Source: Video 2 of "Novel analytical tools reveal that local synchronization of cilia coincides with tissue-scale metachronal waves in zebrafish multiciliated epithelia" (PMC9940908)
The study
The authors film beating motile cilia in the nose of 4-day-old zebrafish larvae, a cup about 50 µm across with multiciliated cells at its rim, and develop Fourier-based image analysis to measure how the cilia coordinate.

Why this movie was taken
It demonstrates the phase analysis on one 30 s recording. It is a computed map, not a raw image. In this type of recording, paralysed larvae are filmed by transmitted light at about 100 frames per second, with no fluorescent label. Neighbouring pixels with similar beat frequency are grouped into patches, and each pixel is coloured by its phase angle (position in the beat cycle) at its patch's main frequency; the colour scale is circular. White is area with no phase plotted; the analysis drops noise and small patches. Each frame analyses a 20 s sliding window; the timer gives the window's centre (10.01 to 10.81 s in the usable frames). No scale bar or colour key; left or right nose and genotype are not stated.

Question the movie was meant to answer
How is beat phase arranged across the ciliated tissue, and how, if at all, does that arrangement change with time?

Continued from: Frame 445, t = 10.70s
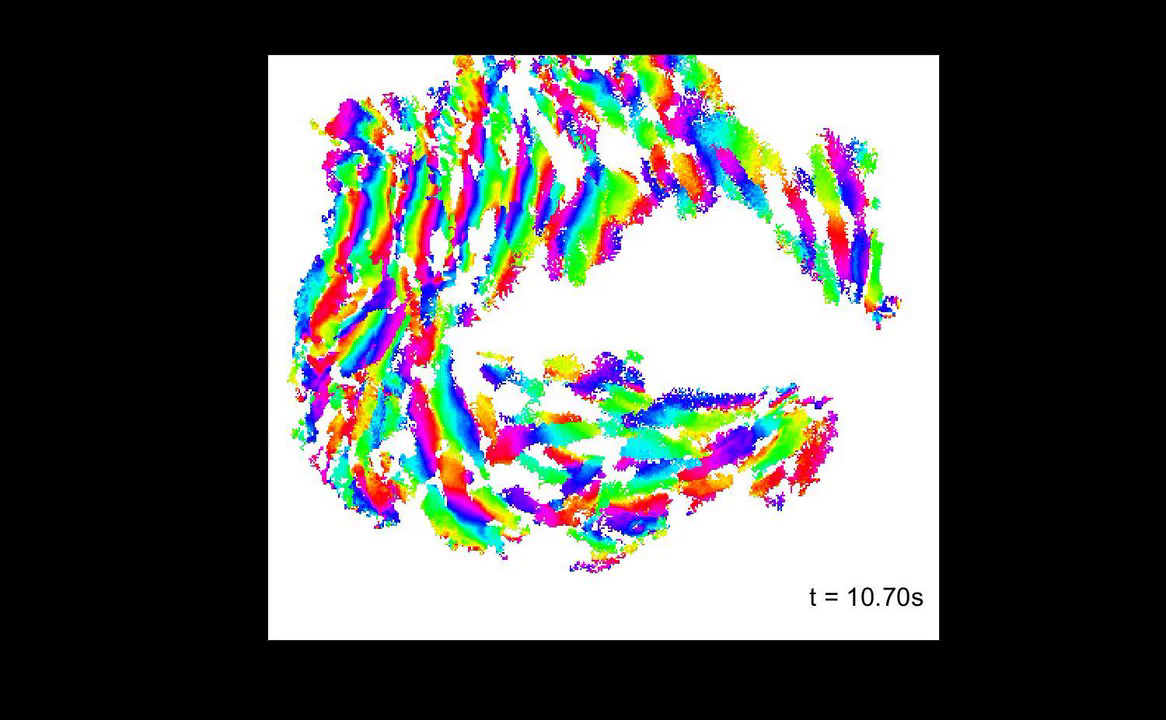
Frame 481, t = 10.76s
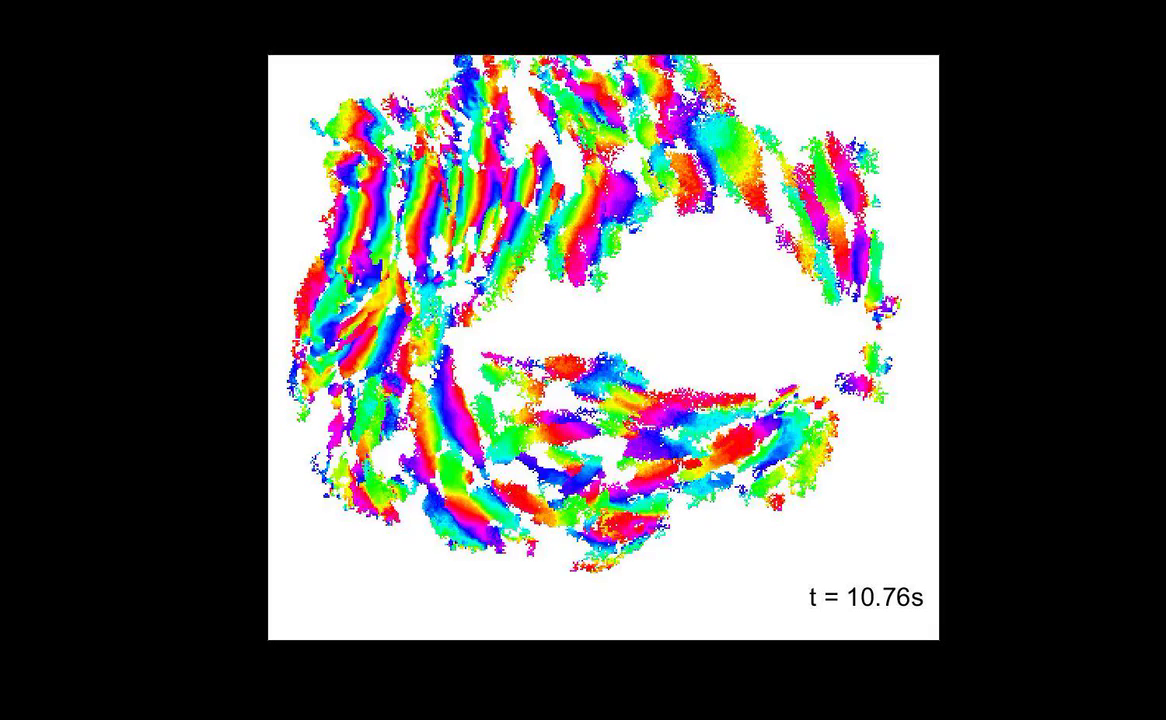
Groups of cilia that flip by roughly half a cycle per sample have several nearby rhythms, which six samples now separate. The segment partway along the thinner arm returned almost to its starting phase. The lower arm's oval patch and its tip each ended about a quarter cycle ahead, keeping their mutual order. The lobe inside the upper flank ended about 0.4 of a cycle behind. Slow slips like these suggest slightly different beat frequencies, with coupling too weak to lock distant regions. The oval and tip may share a rhythm.

The outer flank edge and nested patch advanced together by about a quarter cycle per sample without reversal, ending nearly half a cycle on. The thin inner column ran slightly more than two cycles, again supporting a period just under three samples.

Signal returned in the gap between the arms for the last two samples, changing phase between them. Cilia there probably beat near the detection threshold, rather than having just started.

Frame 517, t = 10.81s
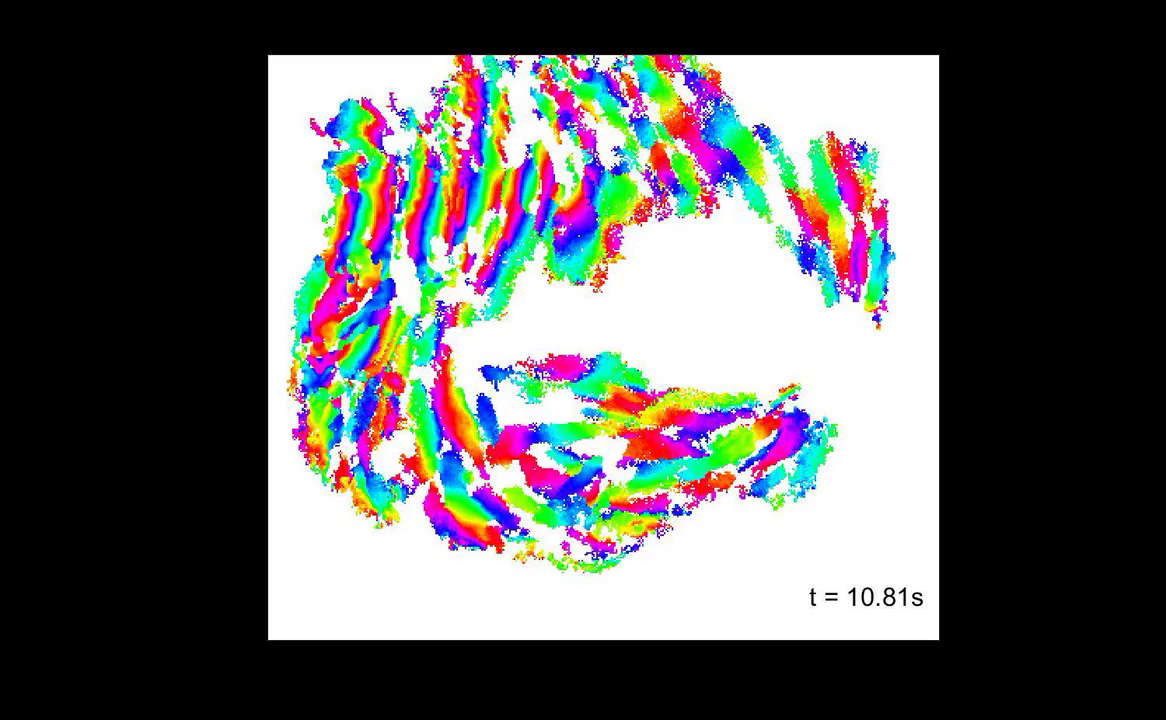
The lobe inside the upper flank switched layout again, and most of the rim kept its regional rhythms. The lobe's steep bands held at first, then abruptly gave way to a gradient toward its inner margin, which lasted through the final three samples and closely matched the layout it had around 10.66-10.69 s. This return to an earlier layout strengthens the idea of two competing frequencies rather than cilia rearranging. The segment partway along the thinner arm changed layout at the same moment, so its main frequency was probably reassigned too.

The lower arm's oval patch and tip both gained about a quarter of a cycle over six samples and kept their mutual order, supporting a shared rhythm. The curved strip gained a similar amount beyond two cycles, while the main upper flank ended about a sixth of a cycle short of its starting phase.

Signal between the arms vanished in the second sample, again probably below threshold. The movie thus shows local phase order with regional slippage; 0.8 s of overlapping windows cannot show how long that order lasts.

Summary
Multiciliated cells at the rim of the larval nasal pit bear cilia that beat by dynein-driven bending. In zebrafish this is known to refresh water over the sensory neurons. From 10.01 to 10.81 s, phase formed smooth gradients within regions, consistent with metachronal waves about 3 µm apart on the flank, but seams divided the rim and no single wave crossed it. Groups cycled at different apparent rates, in cycles per sample: about 0.24 at the outer flank edge, 0.35 in the curved strip, 0.41 to 0.48 in the upper flank and 0.54 in the lower arm's oval patch. Two lower-arm groups slipped past each other by an eighth of a cycle per sample, nearly matching at 10.42 s and about a third of a cycle apart by 10.45 s. Several patches changed abruptly: the thinner arm's tip took a new layout at about 10.46 s, the curved strip's group moved from 0.35 to 0.375 at 10.53 s, and the lobe inside the upper flank switched layout repeatedly, most clearly after 10.64 s. These changes are probably frequency reassignment, as cilia could hardly reorganise so visibly within overlapping 20 s windows. Steps of over half a cycle do not fit single frames at 100 per second, so maps may skip frames. Aliasing and harmonics also leave absolute rates and wave direction uncertain.

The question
Partly answered. Phase is ordered locally: it runs through whole cycles in near-parallel bands whose orientation changes around the rim, broken by seams (10.01, 10.23 s). Over time phase advances, while much of this arrangement, especially the main upper flank and curved strip, is still recognisable at 10.59 and 10.81 s. Relative phase between regions drifts (10.40-10.48 s), though assigning each patch its own frequency makes such slip expected. Some layouts do change, notably the thinner arm's tip (10.46 s onward) and the lobe (10.66-10.81 s). The movie cannot show how long order lasts: 0.8 s of centres shares nearly all of each 20 s window, which favours persistence. A companion movie mapping four fish over ten minutes bears on this; in its clearest example regional wave directions stay broadly similar while patches regroup.

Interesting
1. The lobe alternated between two layouts, closely recovering at 10.79-10.81 s the one it had at 10.66-10.69 s. Overlapping cilia, or one group with a drifting rhythm, could supply two competing frequencies. I am fairly confident about competing peaks, but not their source. Short-window spectra of the raw recording and sparse ciliary labelling would help.

2. The phase gradient reverses, and the apparent rate changes, across the upper flank's seam. It may mark a change in beat direction or coupling. The seam is clear, its cause a guess. Label cell borders and basal bodies, then test whether raising fluid viscosity shifts it.

3. The curved strip and the stretch leading to the thinner arm's tip advanced by nearly the same 0.35 of a cycle per sample until 10.53 s, although the segment next to that stretch flipped by half a cycle. After 10.53 s the strip's step changed at once and the stretch's did not, which suggests shared intrinsic beat properties rather than coupling. Confidence is low because of aliasing and reassignment. Film faster, then ablate the cilia between them and see whether either rhythm changes.

